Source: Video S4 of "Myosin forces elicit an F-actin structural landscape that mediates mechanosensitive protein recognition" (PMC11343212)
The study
The authors ask whether forces from myosin motors change the structure of actin filaments, and whether a force-sensitive actin-binding protein can detect this. They rebuild motor activity from purified proteins on holey carbon cryo-EM grids, for light and electron microscopy.

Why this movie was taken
It tests the role of motor direction, using one motor type at a time. There are no cells. Filaments of chicken skeletal muscle actin, grown from biotinylated seeds, are held at their pointed ends by streptavidin on a grid coated with motors, with ATP present. Left panel, "Pointed end": human myosin-6, which walks towards the pointed end. Right panel, "Barbed end": murine myosin-5a, which walks towards the barbed end. Blue/cyan is rhodamine-actin; grey is eGFP on the myosins, which also marks the substrate (grey was recorded as single images, not as a time series). Arrowheads were added by the authors. Epifluorescence at room temperature; printed clock 0 to 150 s, an exposure every 2 or 3 s. The scale bar length is not stated; the grid type has nominal 1.2 µm holes.

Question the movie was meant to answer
How do anchored actin filaments behave over time under each motor, and does motor direction matter?

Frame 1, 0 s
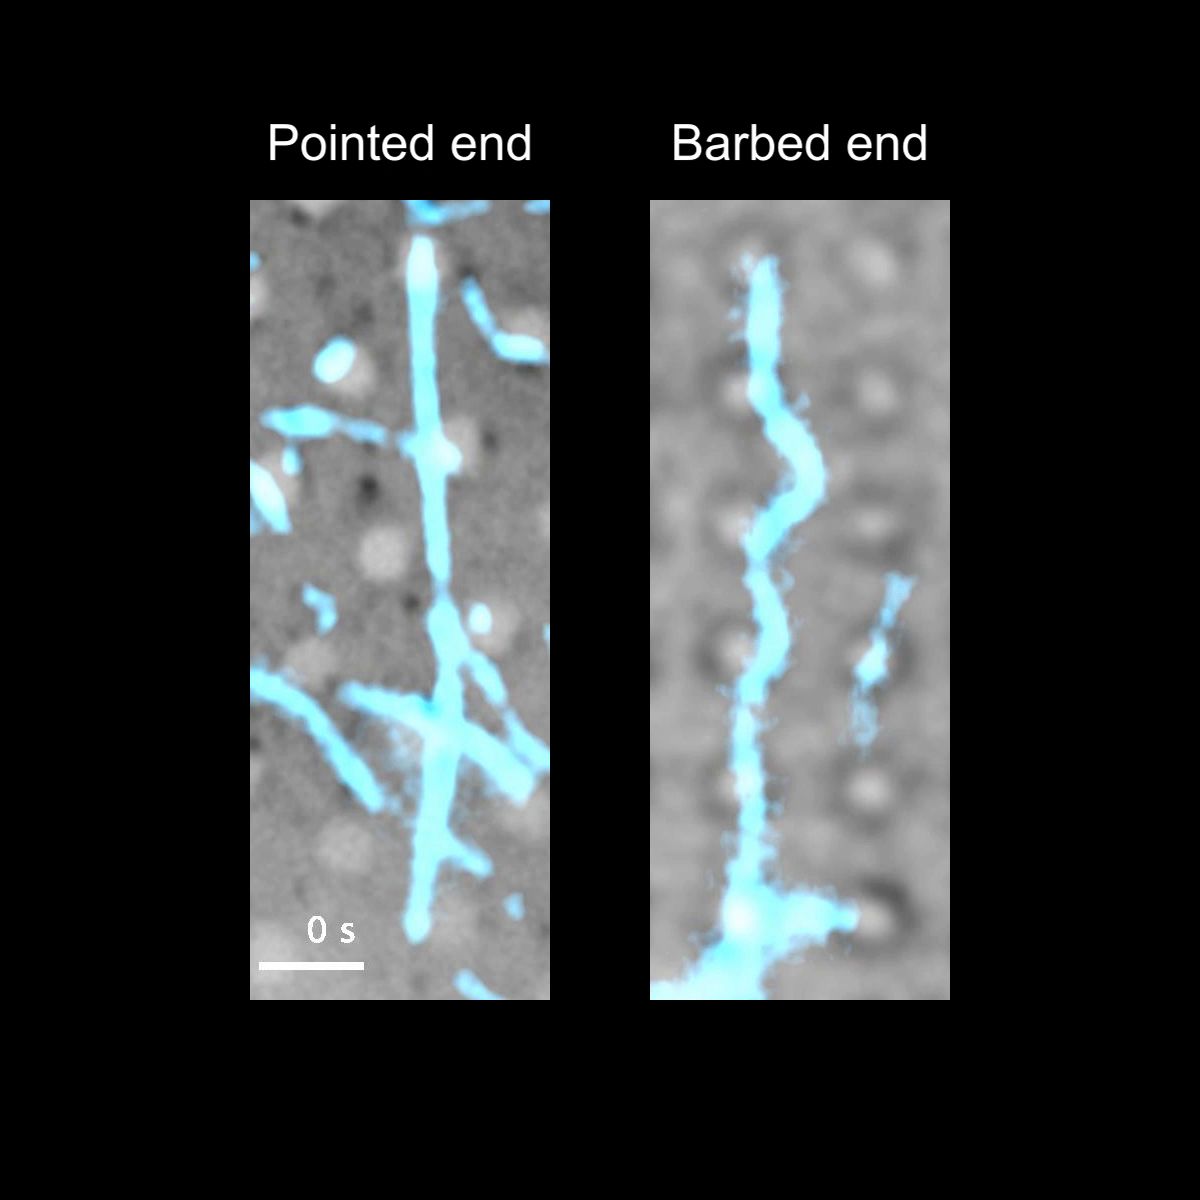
Two opposing forces act on each actin filament here: surface-bound myosins drive it along, while streptavidin holds the biotinylated seed at its pointed end. Each motor binds actin, releases phosphate and swings its lever arm, then lets go when ATP binds. Because the motors are fixed, the filament moves opposite to their walking direction. Myosin-6, stepping toward the pointed end, should drive actin barbed end first, away from the anchor, and pull it taut. Myosin-5a should drive actin toward the anchor, compressing it until it buckles. The movie tests whether reversing motor direction alone switches the load from tension to compression.

At clock 0 s the long myosin-6 filament, or possibly a bundle, runs nearly straight across several micrometres and past shorter neighbours, as expected under tension. The myosin-5a filament already weaves, with a sharp bend between straighter stretches. Actin's persistence length is about 10–15 µm in other work (PMC3545444), so such bends are not thermal and may come from motor compression between points of attachment. But shape alone is weak evidence: in the authors' companion movie without ATP, where motors cannot push, a filament also lies in strong curves and stays that way. Neither the anchors nor filament polarity can be seen, and the grey myosin image is static, so force must be inferred from how actin moves next.

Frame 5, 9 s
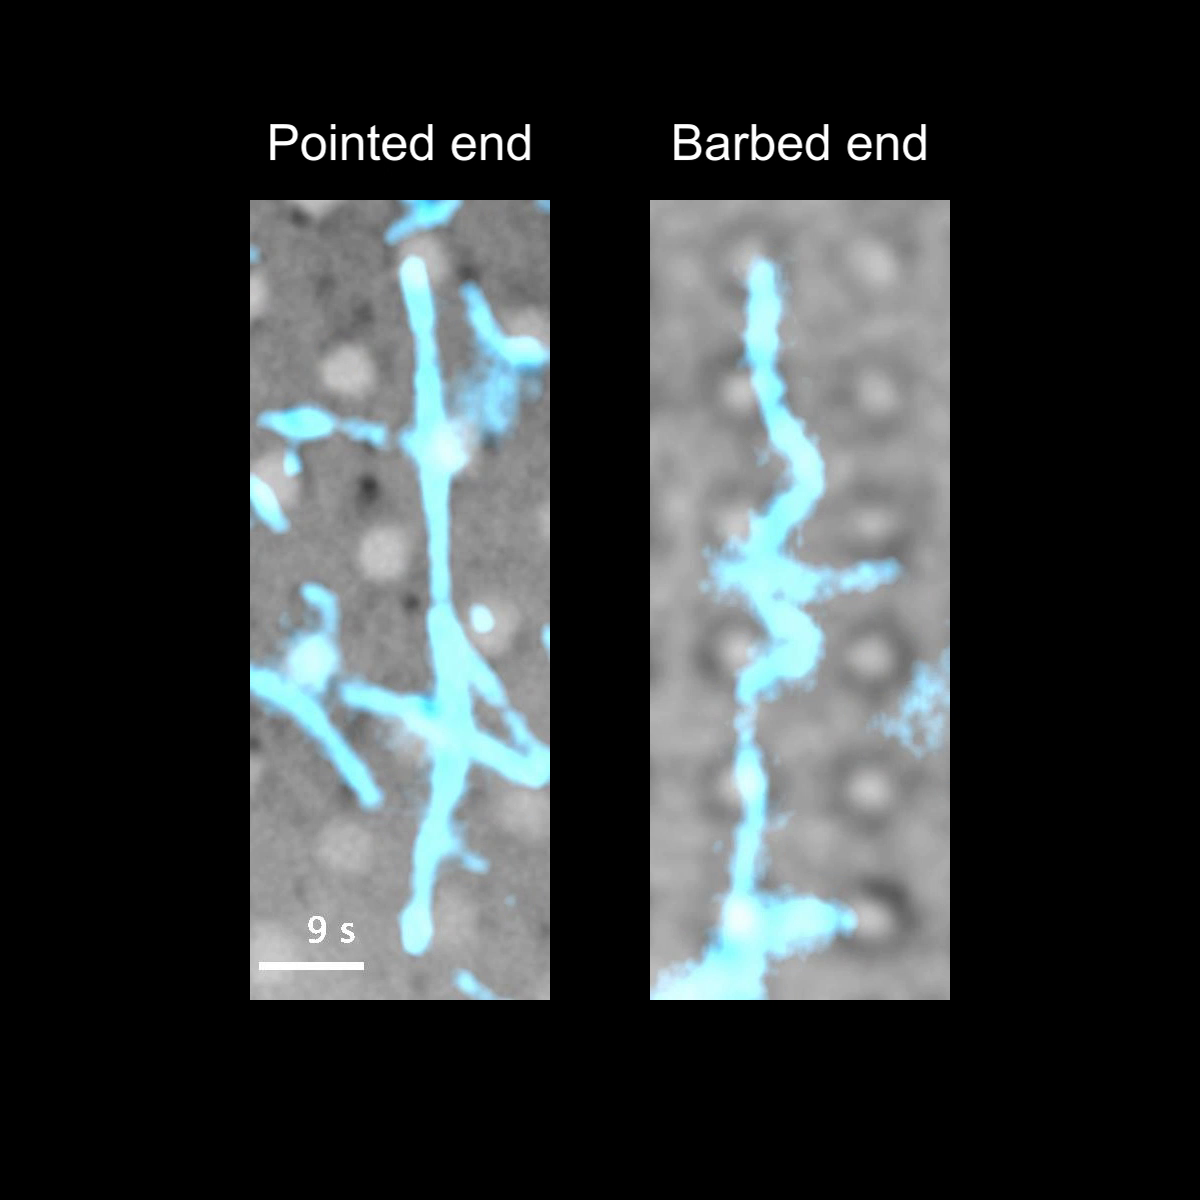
Myosin-5a is now compressing its filament enough to deepen a buckle. The lower of its two bends grows from a shallow bulge into a sharp kink within about 6 s and is still slightly deeper at 9 s, while the upper bend and the straighter stretches beside it barely move. Bending confined to one stretch and sustained over successive exposures argues against thermal wobble: motors are probably feeding actin into a segment whose neighbours are held. A second, short filament joins near the neck between the bends by 6 s, so some extra signal there is not buckling.

The myosin-6 filament instead slides lengthwise and stays nearly straight. Its upper end moves about 0.4 µm and its lower end about 0.25 µm the same way (taking a 2.5 µm hole spacing), while nearby filaments stay put, so drift is unlikely. The upper end gains on the lower one, so the strand carries slightly more slack rather than less. This weakens my earlier reading of its straightness as tension: a firmly anchored end should not move, so its tether may be absent, slipping or taking up slack.

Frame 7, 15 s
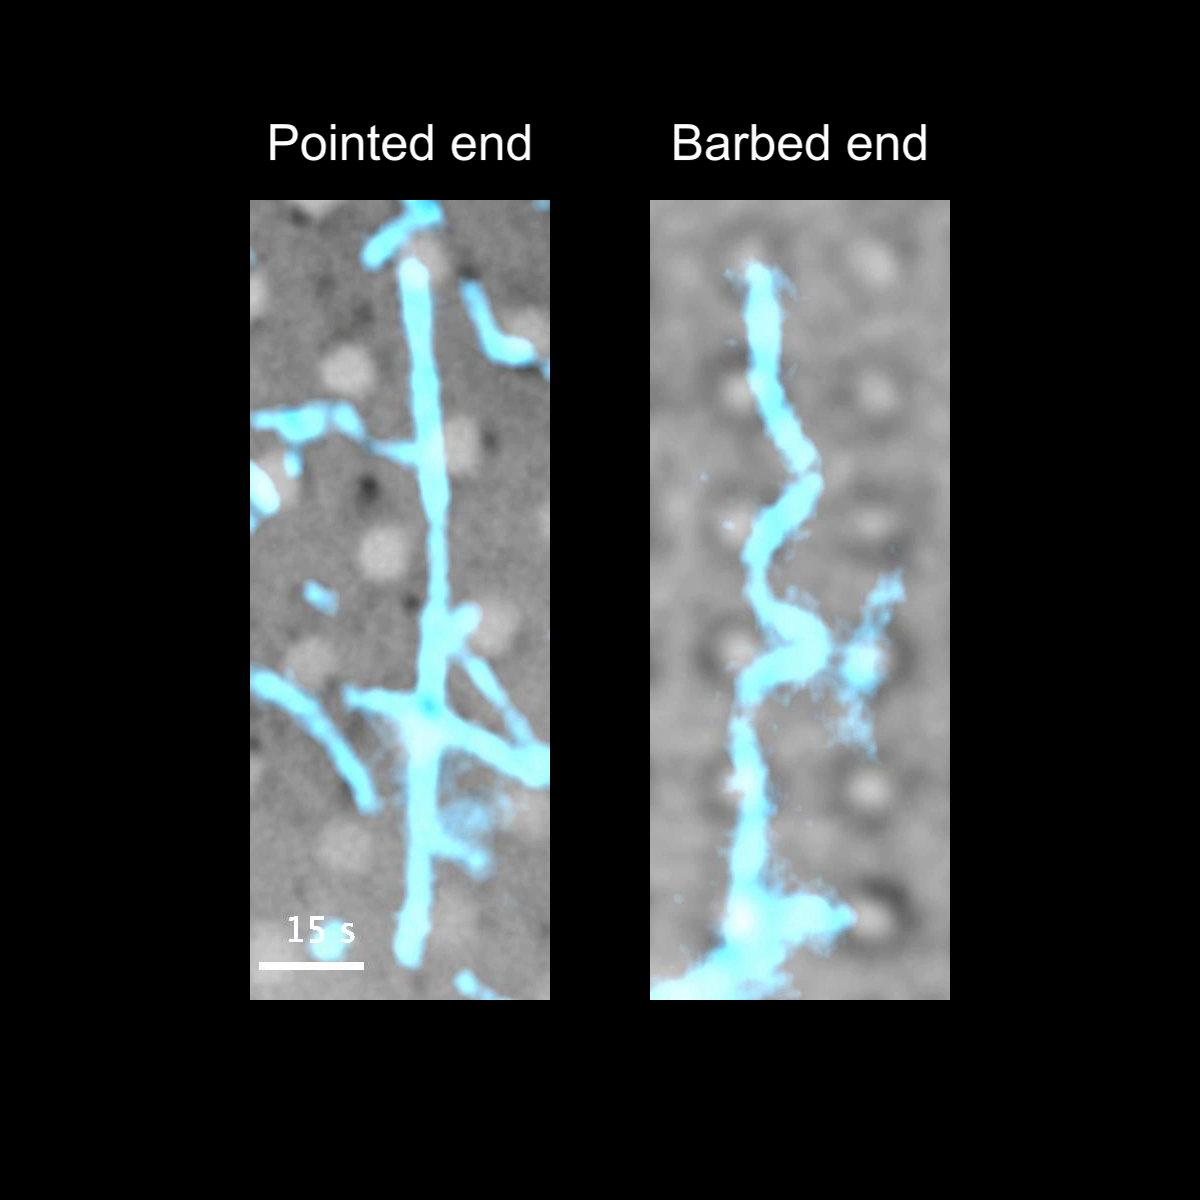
Myosin-6 now seems to be pulling its filament against a held end, so of the options in my last note, taking up slack fits best. The upper end nearly stays put from 9 to 15 s while the lower end advances about a quarter of a micrometre, mostly after 12 s, and the bow near the crossing filaments flattens. If motors drive actin barbed end first, the upper end is probably the anchored pointed end. Flattening seems too slight to explain all of the lengthening, so filaments sliding within a bundle may contribute. One small step cannot settle this.

Myosin-5a keeps its filament buckled. The short filament leaves the neck and ends up beside the lower buckle, exposing a continuous zigzag, so that buckle belongs to the main filament and has bulged farther out since 9 s. The upper bend shows thinner signal at its tip, but it did so at 6 s as well and filled in between, so this flicker is not good evidence of strain or damage. Both ends hold position, consistent with sustained compression; no break is evident.

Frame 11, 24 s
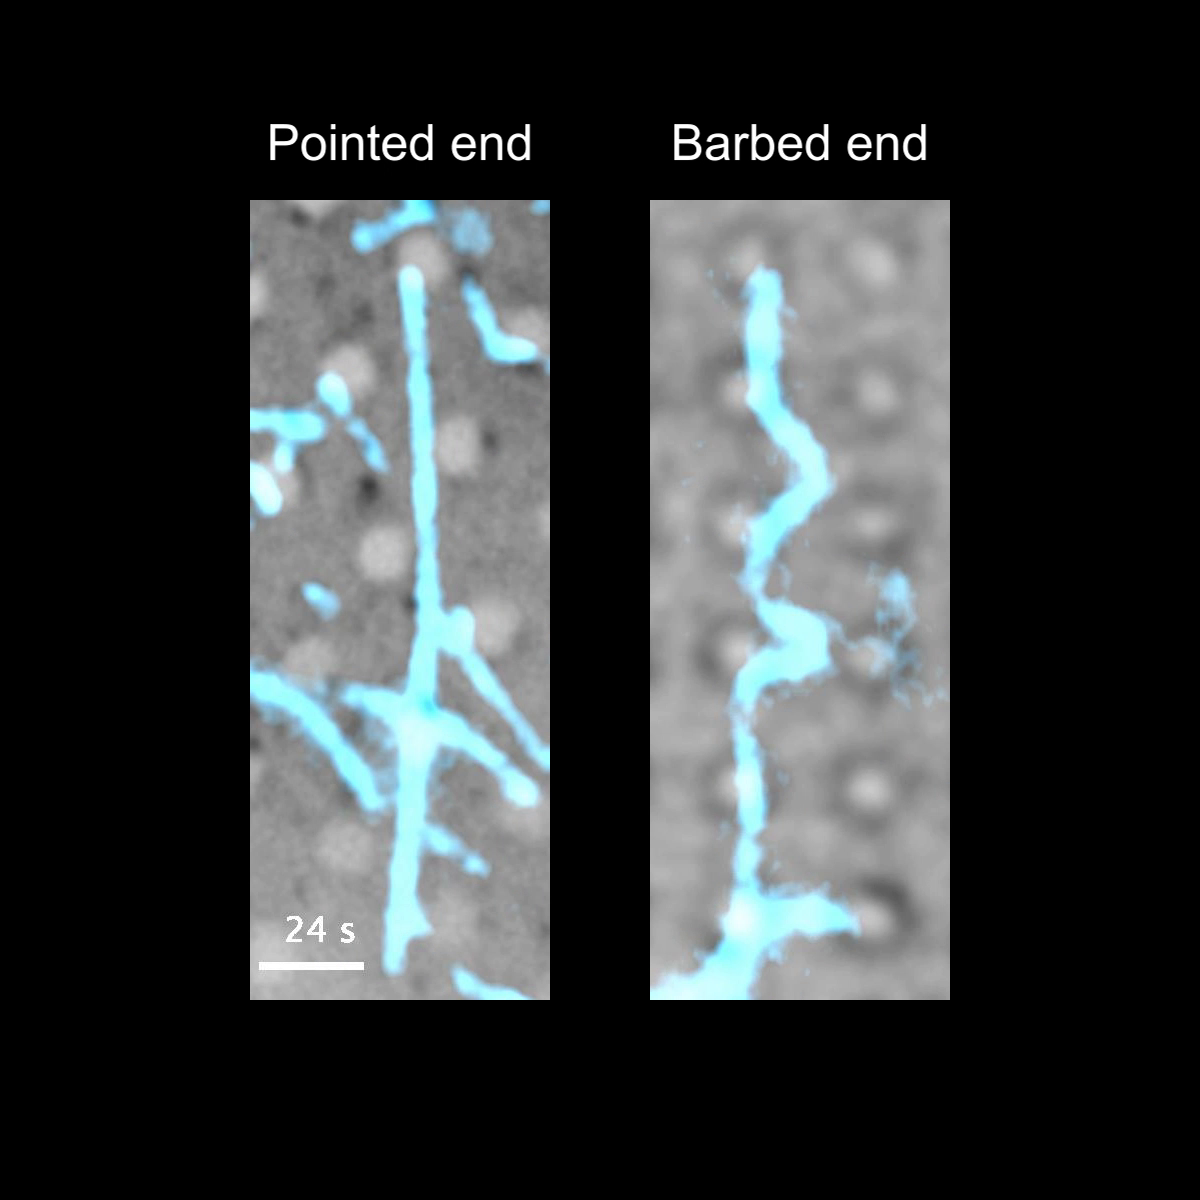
Myosin-6 now appears to hold its filament stretched against an anchor rather than carrying it along. Between 15 and 24 s both ends shift slightly downward and length barely changes. Meanwhile the filament swings sideways, least at its upper end and most, about a third of a micrometre, at the lower one. That pivoting supports an anchored pointed end above and a motor-driven barbed end below. The side contact with a shorter filament separates by 21 s, perhaps releasing a lateral pull. Nearby filaments still reposition, so exhausted ATP is an unlikely reason for the halt. The lower end splits into a narrow tip and a side spur, strengthening the bundle reading.

Myosin-5a keeps both buckles with little further growth, as if compression were balanced by bending stiffness and attachments. The thin spot at the upper bend fills, reappears and fills again, so it marks no lasting damage; the filament remains continuous there at 24 s.

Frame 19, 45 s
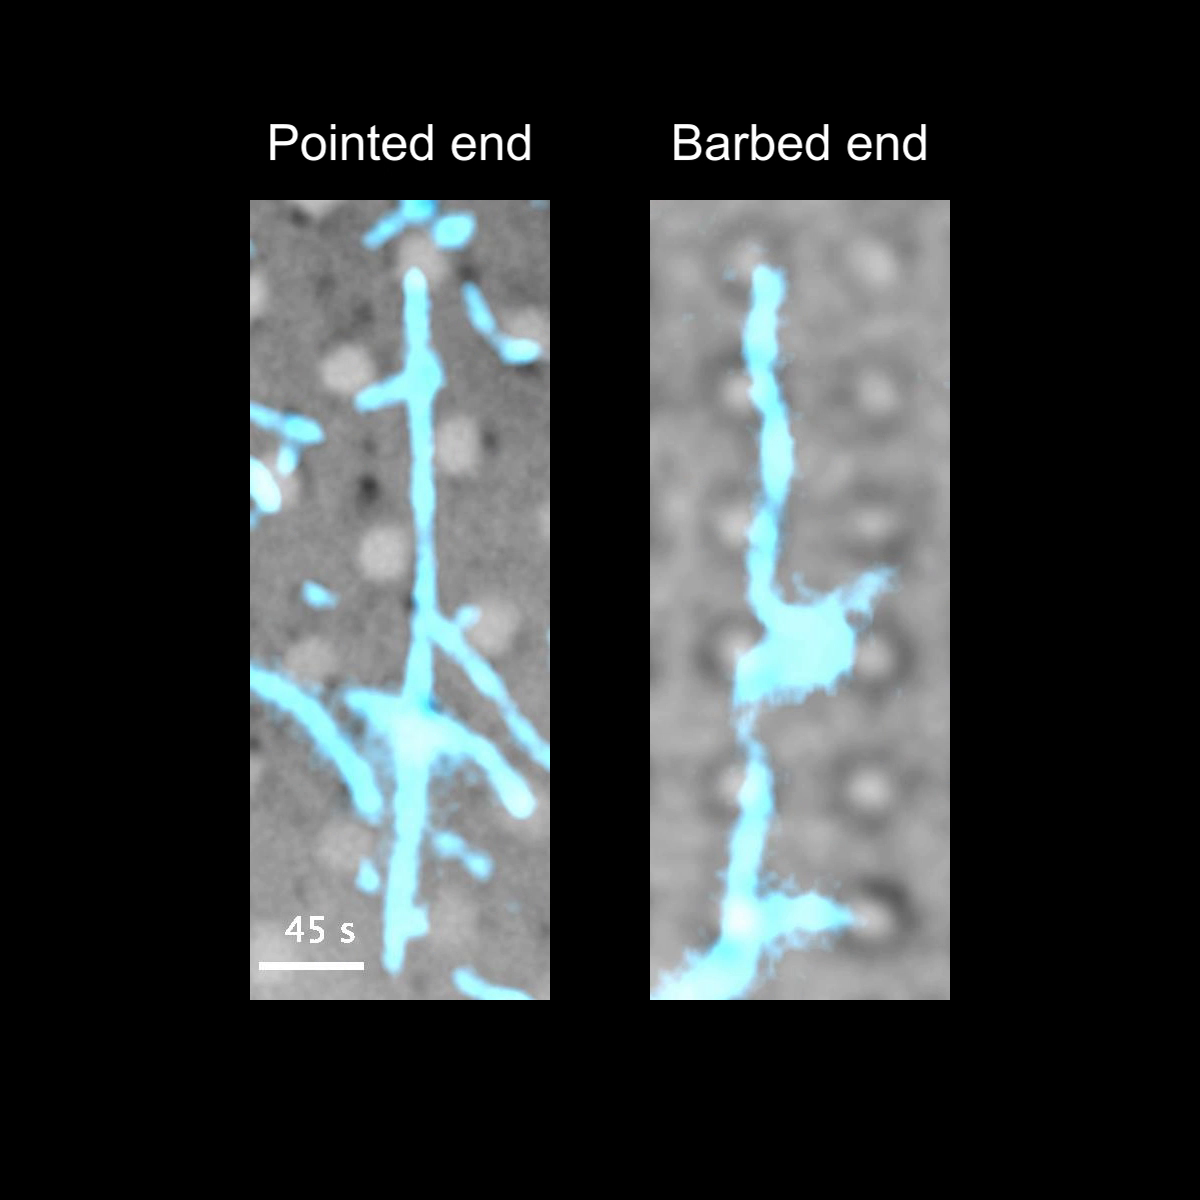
Myosin-5a's apparent force balance breaks suddenly. Until 42 s the upper bend persists while the lower buckle folds into a tight hairpin with its arms almost touching. By 45 s, within one exposure interval, the upper bend is nearly straight and the lower buckle has become a broad, unresolved mass. The upper end does not move, so the upper bend's slack, about half a micrometre, probably passed into the lower buckle. A plausible cause is that motors holding the neck between the bends let go, allowing it to slide. Bending relocated rather than being abolished. A short filament also joins the mass, adding signal, and a break hidden inside cannot be excluded. The faint stretch below still looks connected.

Myosin-6 keeps its filament straight, with both ends nearly stationary. A short filament glides into its upper part around 30–36 s and stays attached there, without visibly bending it. Motors are therefore still active, and the long filament's stillness fits tension against an anchor.

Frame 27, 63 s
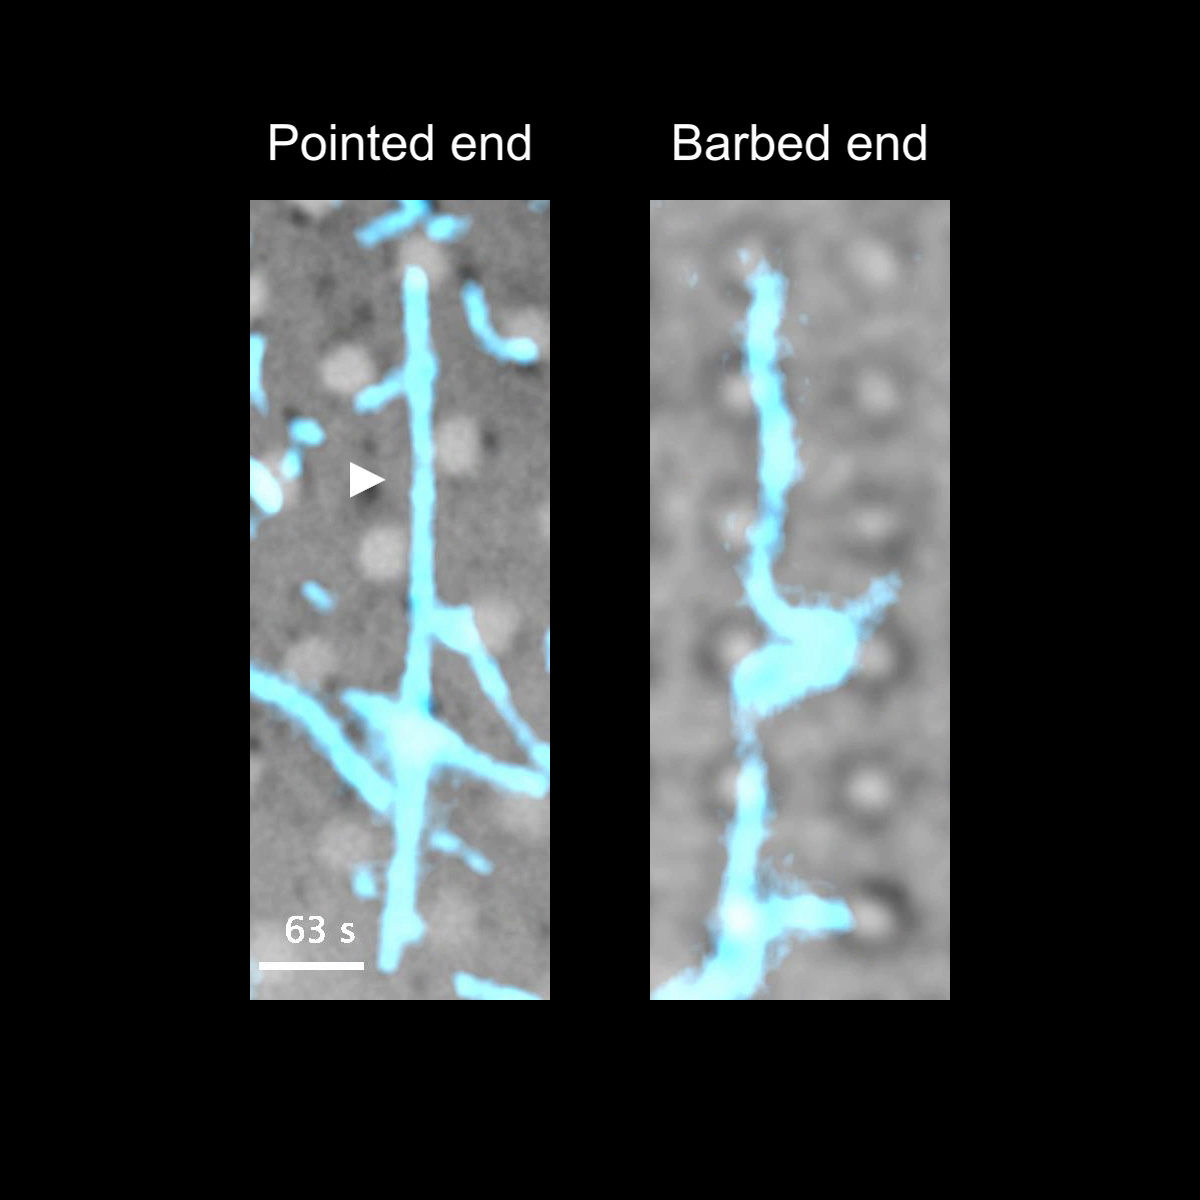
Myosin-5a keeps actin compressed after the sudden shift, now in a single buckle. By 51 s the broad mass resolves into a hairpin, its two arms running continuously around a closed tip, which makes the hidden break I raised less likely. The upper bend does not re-form, so its slack seems to have moved lastingly into this fold. The arms blur together again by 63 s, but faint mobile actin keeps appearing beside the fold, so that need not mean further compression. The thin link below nearly vanishes at 48–51 s and then returns. Its continuity remains uncertain, though the pieces on either side do not separate.

Myosin-6 still holds its filament straight, with both ends nearly fixed, while a curved neighbour glides in to touch its lower part. Motors are therefore still working, and the contact does not visibly bend it, consistent with tension. One spot in its upper half narrows to a faint waist from 48 to 57 s, then fills again by 60 s. That could be a local weakness, fewer filaments in a bundle, or a brief loss of focus; the filling shows it has not parted. The authors' arrowhead now marks that stretch.

